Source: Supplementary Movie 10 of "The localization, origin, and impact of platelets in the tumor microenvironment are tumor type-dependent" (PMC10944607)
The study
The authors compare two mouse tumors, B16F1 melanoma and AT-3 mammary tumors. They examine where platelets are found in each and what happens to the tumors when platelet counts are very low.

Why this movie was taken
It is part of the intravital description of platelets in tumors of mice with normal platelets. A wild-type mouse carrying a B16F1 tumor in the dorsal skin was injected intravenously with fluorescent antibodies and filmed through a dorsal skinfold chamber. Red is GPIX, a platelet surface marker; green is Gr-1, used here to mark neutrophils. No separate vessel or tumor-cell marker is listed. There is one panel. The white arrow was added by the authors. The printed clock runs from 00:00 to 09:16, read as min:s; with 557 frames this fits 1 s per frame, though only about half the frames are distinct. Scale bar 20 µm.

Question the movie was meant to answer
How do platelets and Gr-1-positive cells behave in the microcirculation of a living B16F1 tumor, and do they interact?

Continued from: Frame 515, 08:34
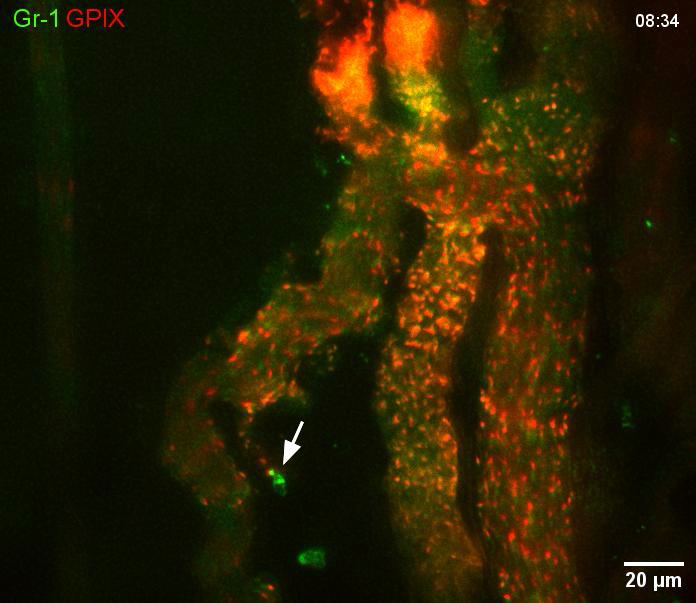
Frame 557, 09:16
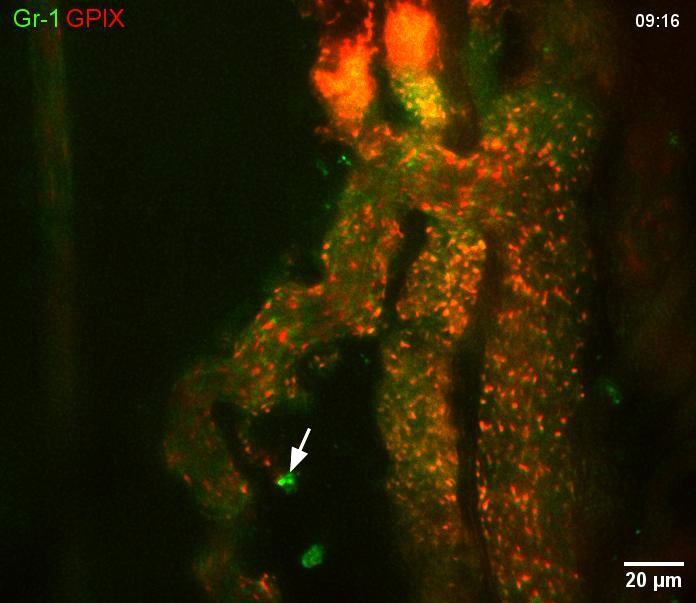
The middle channel drains backward while its neighbour flows on. Its platelet column slides about 32 µm toward the junction in 42 s, in almost every second, the longest unbroken reversal so far, so the crowd's edge is carried along rather than held at a standing zone. In the widest channel, platelets blur or streak at 08:55–09:02 and look shorter at 08:48 and 09:16, but they are replaced every second at all these times. Shape changes there do not follow the middle channel's movements, so a shared slow-down is not shown; a shifting pressure balance across the middle channel explains its reversal better.

The two packed GPIX masses upstream have held their outlines throughout and their GPIX signal has risen somewhat. They fit the occlusive microthrombi that the authors describe in this movie, although fibrin is not labelled.

The arrowed Gr-1-positive cell moves about 3 µm toward the middle channel. One GPIX spot stays behind on its path, while a weaker patch remains on its rear, so contact continues but may be lessening. The cell beside the widest channel brightens and crawls about 8–9 µm toward the junction and vessel wall; its dimming was temporary. The lower cell mainly turns.

Overall, this movie supports brief platelet contacts with a Gr-1-positive cell in blood and one lasting association, at the rear of a migrating cell, from 05:12 to 09:16.

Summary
In this B16F1 tumor, platelets travel mostly as separate cells through wide, connected vessels whose flow differs sharply. In the widest channel platelets are replaced within about a second; Gr-1-positive cells pass at up to 50–70 µm/s, and flow slows at times without being seen to stop. In the middle channel, platelets slide as one column at no more than about 2–3 µm/s: forward about 95 µm until 05:30, back until about 06:40, forward until about 07:50, and back again to 09:16. Two packed GPIX masses upstream stay in place throughout, fitting the occlusive microthrombi the authors describe.

One Gr-1-positive cell, probably a neutrophil, stays arrested at the side-branch wall until 04:50, then detaches and leaves through the widest channel by 04:58 with GPIX on its trailing side. Others stream past (01:51–01:57), roll along the widest channel's wall (03:24–03:36) or move through a probable deeper vessel (05:30–05:46). Three cells crawl in the tissue: one near the lower side branch from the start, one beside the widest channel that covers about 45 µm from 04:26, and the arrowed cell, which covers about 21 µm from 04:26 to 09:16 and carries a GPIX patch at its rear from 05:12.

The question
The movie answers partly. Platelets mostly flow past, crowd loosely in slow blood or sit in packed masses. Gr-1-positive cells stream, roll, arrest or crawl. The best evidence for interaction is the arrowed cell: its GPIX patch stays at the trailing pole for about four minutes while the cell moves and turns, well above the signal on a GPIX-free cell nearby, and weakens after about 08:40. On the arrested cell, GPIX changes every second, so most overlap there is passing platelets or very brief contact, though some GPIX leaves with it. The rolling cells and the cell near the lower side branch show no lasting GPIX, so contact is neither universal nor needed for movement. Without vessel or depth information, in one field with few cells, the movie cannot show how common contact is, what bonds hold it, or whether it has any effect.

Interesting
First, a GPIX patch rides at the rear of a migrating Gr-1-positive cell. In neutrophils, PSGL-1, a receptor for P-selectin, gathers at the uropod (PMC2671458), so an activated platelet could be held there; a fragment, or platelets in a fine vessel beside the cell, could look similar. I am fairly confident of the co-movement, less of the attachment. Z-stacks with Ly6G, P-selectin and a vessel label, with and without PSGL-1 blockade, would test it.

Second, the middle channel's blood reverses while the widest channel keeps flowing. The reversals are clear; a shifting pressure balance, perhaps from microthrombi or blocks elsewhere, is a guess. In other window-chamber tumors, total stasis is rare and fluctuating red-cell flux is common (PMC7793090). A plasma tracer with simultaneous imaging of the feeding and draining vessels would show the cause.

Third, the Gr-1-positive cell detaches after nearly five minutes of arrest, with GPIX signal trailing. Platelets may stabilise its adhesion, add drag that helps free it, or merely accompany it. Reversible arrest is well supported; a platelet role is speculative. Comparing arrest times after platelet depletion, while measuring local flow, would test it.

